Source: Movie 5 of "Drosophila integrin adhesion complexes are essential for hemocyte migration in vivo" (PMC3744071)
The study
The authors film hemocytes (fly immune cells) of the dorsal patches in early pupae, through the transparent cuticle, and use hemocyte-specific RNAi to test what integrins and other adhesion-related proteins do in their movement.

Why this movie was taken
It tests rhea, the fly homologue of talin, an integrin-activating protein. Three panels show different pupae: left, control (labelled yscv, y1 sc1 v1); middle, rhea RNAi line 32999; right, rhea RNAi line 33913. The hmlΔ-GAL4 driver expresses GFP (shown in grey) in hemocytes and drives the RNAi. Coloured dots mark manually tracked cell centres and coloured lines their paths; colours only tell tracks apart. Spinning disc confocal, 40× objective, a frame every 2 min for 28 min. Printed clocks are hours:minutes after pupa formation and differ by panel: 02:44 to 03:12 (left), 03:11 to 03:39 (middle), 03:25 to 03:53 (right). Scale bars 10 µm. No wound is made.

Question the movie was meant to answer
Does depleting rhea in hemocytes change how they move, and if so, how?

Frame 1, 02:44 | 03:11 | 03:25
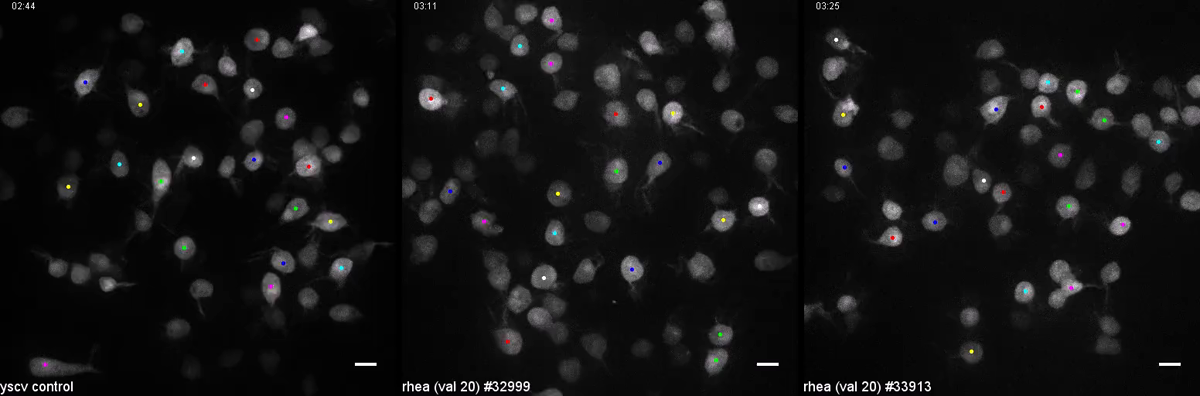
These hemocytes, mostly macrophage-like plasmatocytes judging by their Hml driver, sit beneath the pupal cuticle a few hours after the stage when, in other work, the steroid ecdysone turns the sessile larval patches into migrating cells (PMC3863427). A crawling hemocyte pushes out actin-rich protrusions, grips the matrix through integrins, then contracts and releases its rear. Talin, encoded by rhea, binds integrin β tails and couples them to actin, acting as a clutch. In mammals it also switches integrins to their active state; in flies that step seems dispensable for development, and the talin head instead reinforces integrin clustering (PMC4230843). Losing talin could cost cells traction and slow them, or loosen excess grip and free them; with no wound to attract them, the test is of spontaneous movement.

At the start, hemocytes in all three pupae are dispersed, mostly as single cells with a few small clusters. Many are round, while others are teardrop- or spindle-shaped with thin processes, as in the close-up of the control, suggesting some are already polarised or tethered. Both rhea RNAi populations also carry such processes, so knockdown has not abolished protrusion or emptied the patches. GFP reports driver activity and cell shape, not remaining talin. One frame cannot reveal speed, and the knockdown pupae are 27 and 41 minutes older than the control, a possible confounder.

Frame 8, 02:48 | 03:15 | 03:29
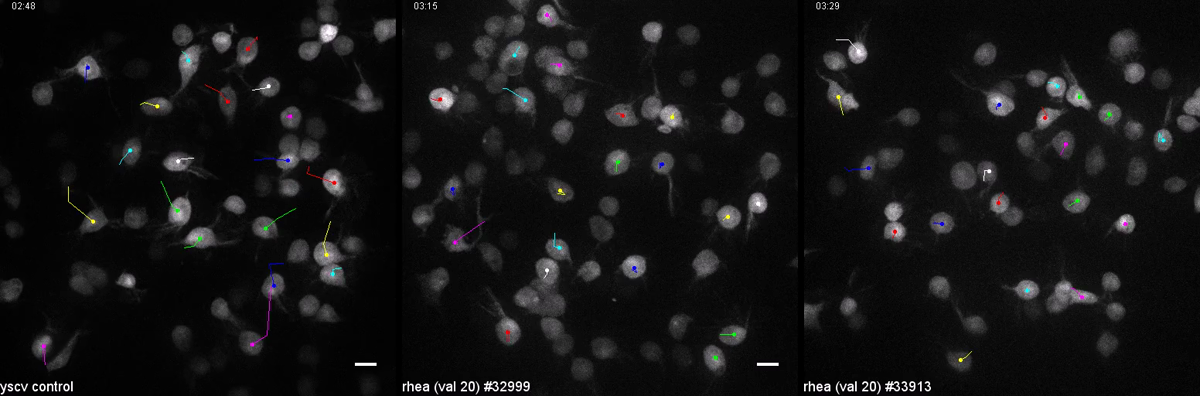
Control hemocytes are already wandering, while most rhea RNAi hemocytes stay nearly in place. Over 4 min several tracked control cells move roughly 10–20 µm, in different directions, which argues against whole-tissue drift or a shared attractant. Their movement is uneven: one cell barely shifts at first and then covers about 13 µm in the next 2 min. Another is tracked over about 20 µm in the first 2 min and then slows, but the body at the endpoint is dimmer and double, and a faint untracked neighbour had been much closer to that spot, so this jump is more likely a switch of cells than a burst of crawling.

In both knockdowns most tracked bodies shift only a few micrometres, apart from a few that travel about 10 µm or more. Yet knockdown cells still rearrange long processes, and one in line 33913 shows a conspicuous new one while its body barely moves. Protrusion therefore seems less affected than translocation, as expected if talin loss weakens the clutch that turns actin force into traction. Agreement between two lines helps, but the pupal age difference remains, and two steps are a short sample.

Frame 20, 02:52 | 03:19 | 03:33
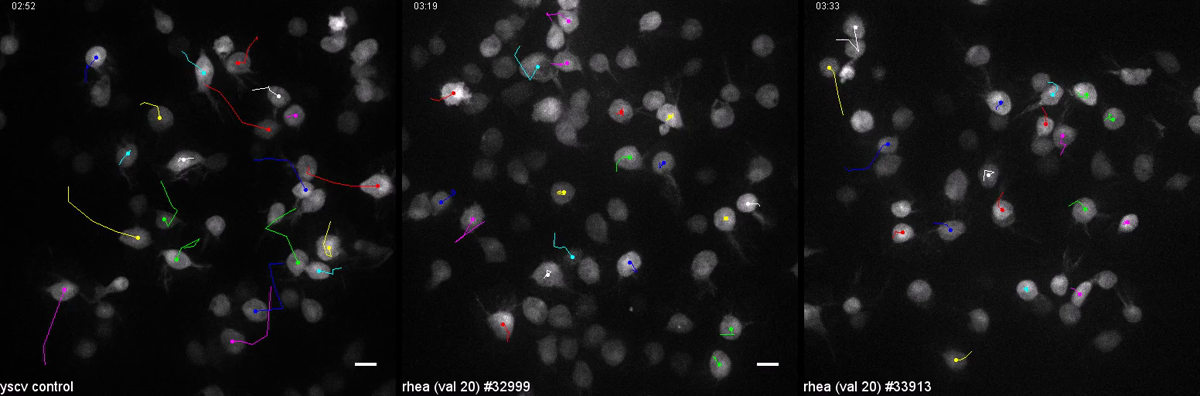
Control hemocytes are now sustaining their travel rather than just jumping. Four of them take successive 2 min steps of roughly 8–16 µm in nearly constant directions, each covering about 20–28 µm in 4 min. Such regular steps suit repeated cycles of gripping and rear release better than a single tether snapping. Other control cells turn sharply or stay put, and the cell on the track with the earlier 20 µm jump now creeps at 4–5 µm per step, which fits a switch of cells better than a crawling burst.

Most rhea RNAi hemocytes still shift only a few micrometres. The exceptions move in bursts that do not last: two in line 33913 move 11–12 µm and then nearly stop, and two in line 32999 double back, one almost to where it started. The deficit may therefore lie in sustaining displacement as well as in speed. Probably, weakly coupled integrins let a cell take hold occasionally without building on it, although elastic recoil of a tethered process could also pull a cell back. Two knockdown tracks end here, so some movers may be missed.

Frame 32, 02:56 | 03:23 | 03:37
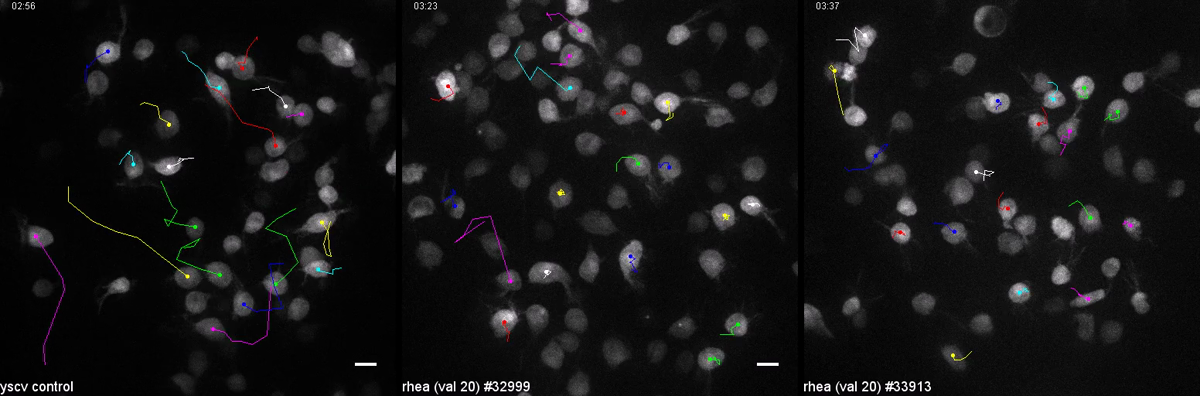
Directional persistence in the control hemocytes comes and goes cell by cell. One keeps its heading, adds steps of about 13 and 16 µm, and is now nearly 70 µm from its start, which suggests its front stays polarised through repeated cycles of grip and release. Another that had doubled back now covers about 20 µm on a steady course, while one earlier traveller slows. The leftmost veers and moves about 22 µm in one step, and another stretches into a spindle with processes at both ends. One fast cell leaves the field, so the tracks undercount control travel.

Most rhea RNAi cells still make small shifts, but line 32999 supplies two exceptions: one advances about 17 µm and nearly stops, and another, previously doubling back, is tracked about 31 µm in its last step, farther than any control step here. No cell lay at that endpoint before, and the body that appears is of similar brightness, so this may be one cell. Talin loss therefore may not exclude large displacements, although a weakly anchored cell could have been dislodged rather than crawled, or another cell could have come into focus there. No tracked cell in line 33913 makes a comparable jump.

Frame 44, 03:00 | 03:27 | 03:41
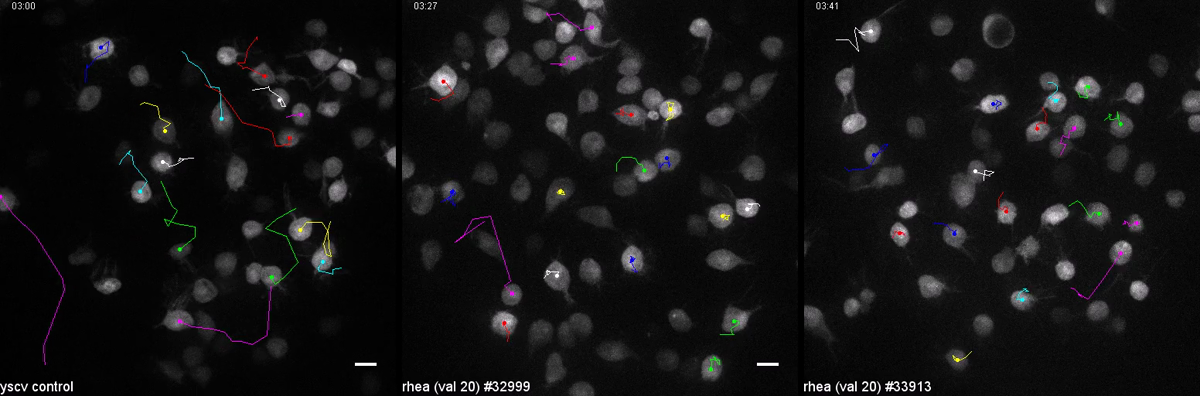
Rear release appears to be driving travel in a control hemocyte: the spindle on the right with processes at both ends moves about 12 µm toward one of them, then rounds up. Other controls keep roaming: the leftmost travels about 25 µm along one heading to the field edge, and several take 5–10 µm steps. Three control tracks end, including the 70 µm traveller, so the remaining tracks probably understate control motility.

Most rhea RNAi bodies still barely shift. In line 32999, the cell tracked over 31 µm now manages only about 4–5 µm per step, so that displacement was not the start of a sustained run; another moves about 18 µm before its track ends.

In line 33913, a spindle joined by a thin link to a rounder neighbour slides about 12 µm onto it, and the overlapping pair looks like one two-toned teardrop. Only a single round body is resolved at the next step, about 15 µm farther on, so that step may belong to the neighbour. This is weak evidence for persistent crawling: the link could have reeled the two cells together, or residual talin could have supplied a short burst of traction.

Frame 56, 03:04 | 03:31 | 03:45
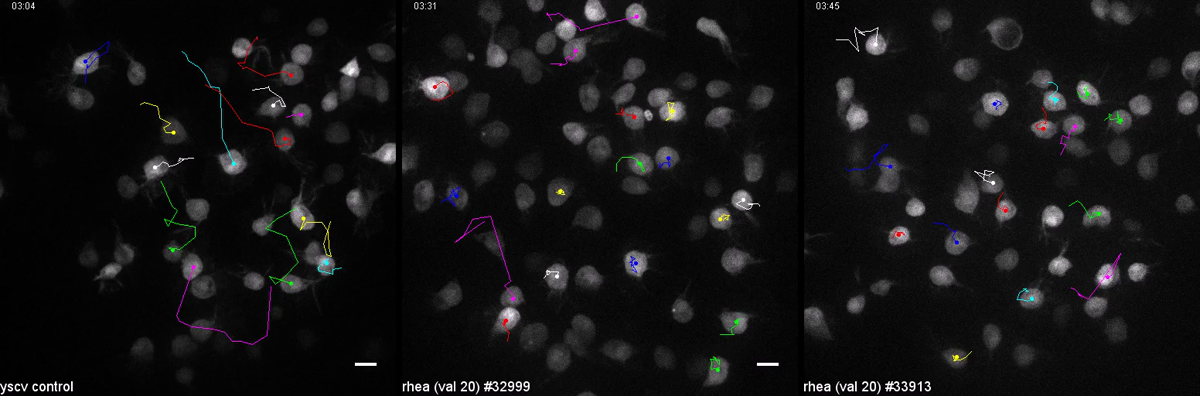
The control hemocytes can pause, re-aim and set off again. One long-range traveller barely moves for 2 min while pointing processes inward from its path, then covers about 23 µm along them in a sharp turn. Protrusion thus precedes translocation, probably as the new front gains grip and the old adhesions let go. Another control keeps its heading with steps of about 9 and 13 µm. A third holds a long bundle of processes but shifts only about 4–5 µm, so protrusion alone does not ensure travel in controls either.

Most rhea RNAi bodies still jitter by a few micrometres. In line 33913, the body left after the two cells overlapped is tracked about 11 µm back and then nearly stops, dimming and brightening again as if it left focus and returned, so its path says little about traction.

One line 32999 cell holds a long process to one side and is then tracked about 20 µm in that general direction in a single step. The body that appears is nearer in brightness to this cell than to its brighter neighbour, so this is probably a real displacement, by a grip that held or by a pull along the process. A knockdown cell can therefore occasionally do what the control traveller does.

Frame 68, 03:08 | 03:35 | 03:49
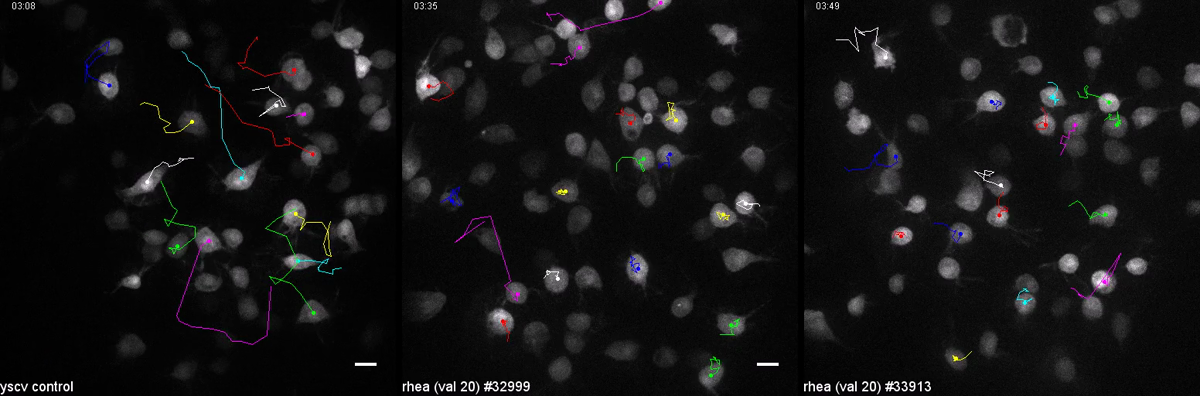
Control hemocytes are taking shorter steps now but still travel: several move about 10-11 µm in one step, and one keeps its heading over both steps for about 17 µm. Another first holds processes away from its path, then moves about 10 µm toward them, again suggesting that the new front grips before the body follows. The steady traveller beside it slows to about 3 µm while stretching into a spindle, perhaps because its rear has not yet released.

One control elongates, shifts about 8-9 µm and returns nearly to its start, so doubling back alone is not a sign of talin loss, and I gave it too much weight.

Tracked rhea RNAi cells mostly creep, with no step much above 6 µm in either line. In line 32999 one extends a prominent process while its body barely moves, but the cell that made the 20 µm leap continues about 6 µm per step along one heading. Knockdown therefore appears to reduce travel without abolishing protrusion or all persistence.

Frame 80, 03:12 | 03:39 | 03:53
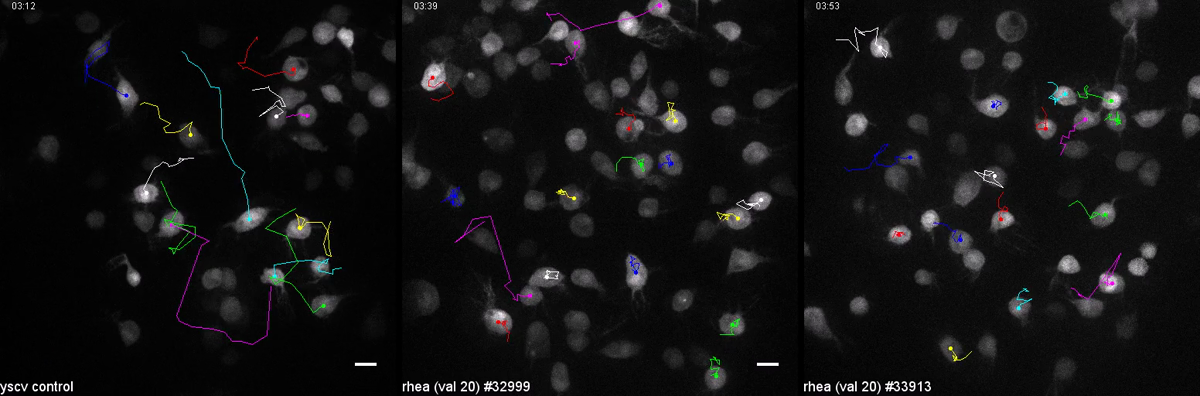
The control hemocytes still convert shape change into travel at the end of the movie. The steady traveller that had stretched into a spindle shortens and advances about 10 µm, then another 9 µm as it elongates again, ending more than 80 µm from its start; this supports my guess that its rear had not yet released. A second spindle, on the right, likewise rounds up as it advances about 11 µm. The cell that made the long sharp turn now veers again and covers about 9 µm per step. Most other controls shift only a few micrometres, so motility remains uneven.

Tracked rhea RNAi cells take steps of about 6 µm or less in both lines. One in line 32999 keeps processes at both ends while its body barely moves, and the cell that had leapt 20 µm there nearly stops at the field edge even as it spreads long processes.

Controls have now reached the age at which line 32999 began, yet some still travel farther per step than most of its cells did then, making age a weaker explanation for that line, though not for 33913. The gap at matched age is smaller, with median steps of about 4 µm against 2.7 µm. Overall, talin probably provides the integrin–actin traction that sustains travel, with protrusion less dependent on it.

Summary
Hemocytes crawl by extending actin-rich processes, gripping the matrix through integrins, and contracting to pull up the rear. Talin (rhea) couples integrins to actin and strengthens their adhesions. With no wound made, these cells moved spontaneously. From 02:44 to 02:52, control hemocytes travelled in different directions, several covering 20–40 µm. One was more than 80 µm from its start by 03:00, and another by 03:12. Their travel was uneven: cells paused, turned and set off again, and some barely moved. Control steps also shortened, from a median of about 5 µm per 2 min early on to 3–4 µm later.

In both rhea RNAi pupae (03:11–03:39 and 03:25–03:53), the median step was about 2 µm, and most tracked cells never got farther than about 15 µm from their start. They still extended and rearranged processes, so talin loss appears to impair translocation more than protrusion. A few moved farther: three in line 32999 made single steps of 17–31 µm, and one track in line 33913 advanced about 27 µm as a spindle slid onto a linked neighbour, then backtracked. Probably, weak integrin–actin coupling lets a cell reach out without building steadily on its grip.

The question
The movie answers it partly. Hemocytes in both rhea RNAi pupae travel less than controls and rarely sustain a heading, although they still make processes. The contrast is visible by control 02:52 against 03:19 and 03:33, and clearest in the final paths at 03:12, 03:39 and 03:53. Lost control tracks probably understate the difference.

Agreement between two lines makes an off-target effect less likely. However, each condition is one pupa, talin remaining is not shown, and the pupae differ in age. Controls here at 03:12 overlap in age with the start of line 32999 only. The study's Movie 3 includes another control (y1 v1) filmed at 03:25–03:53, matching line 33913: its cells step about 3 µm per 2 min and several end 25–50 µm away. Age or background may therefore explain part of the gap, but probably not all. The movie cannot show whether integrin clustering or activation, adhesion or force transmission is what fails.

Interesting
1. A control traveller pointed processes inward from its path before turning sharply (03:00–03:04), whereas many knockdown processes led to no travel. One knockdown cell in line 32999 did leap about 20 µm in the general direction of its process (03:29–03:31), so the link is weakened rather than lost. Processes may choose direction, with talin converting them into traction. Moderately sure; some may be trailing tethers. Test by imaging F-actin and talin together, then laser-cutting single processes.

2. The rare large displacements in knockdowns may be passive dislodgement, recoil of links or bursts using residual talin. In line 33913 (03:37–03:45) two linked cells came to overlap, so a process between hemocytes may have pulled them together. Low confidence, as overlapping bodies cannot be told apart. Test with faster volumetric imaging, inert beads in the hemolymph to reveal flow, and talin staining of individual cells.

3. One large, rounded cell in line 33913, about 15 µm across, has a dark interior with a brighter rim from 03:35, its interior filling in somewhat by 03:53. It could hold a big vacuole, perhaps from engulfment, or be a swollen, dying cell. A control here shows a smaller dark pocket at 03:10–03:12, and several hemocytes in the Movie 3 y1 v1 control have dark cavities, so this is probably not specific to talin loss. In other work, pupal hemocytes vacuolate as they phagocytose larval tissue (PMC3863427). Unsure; test with lysosomal, fluid-uptake and death markers across many pupae of each genotype.

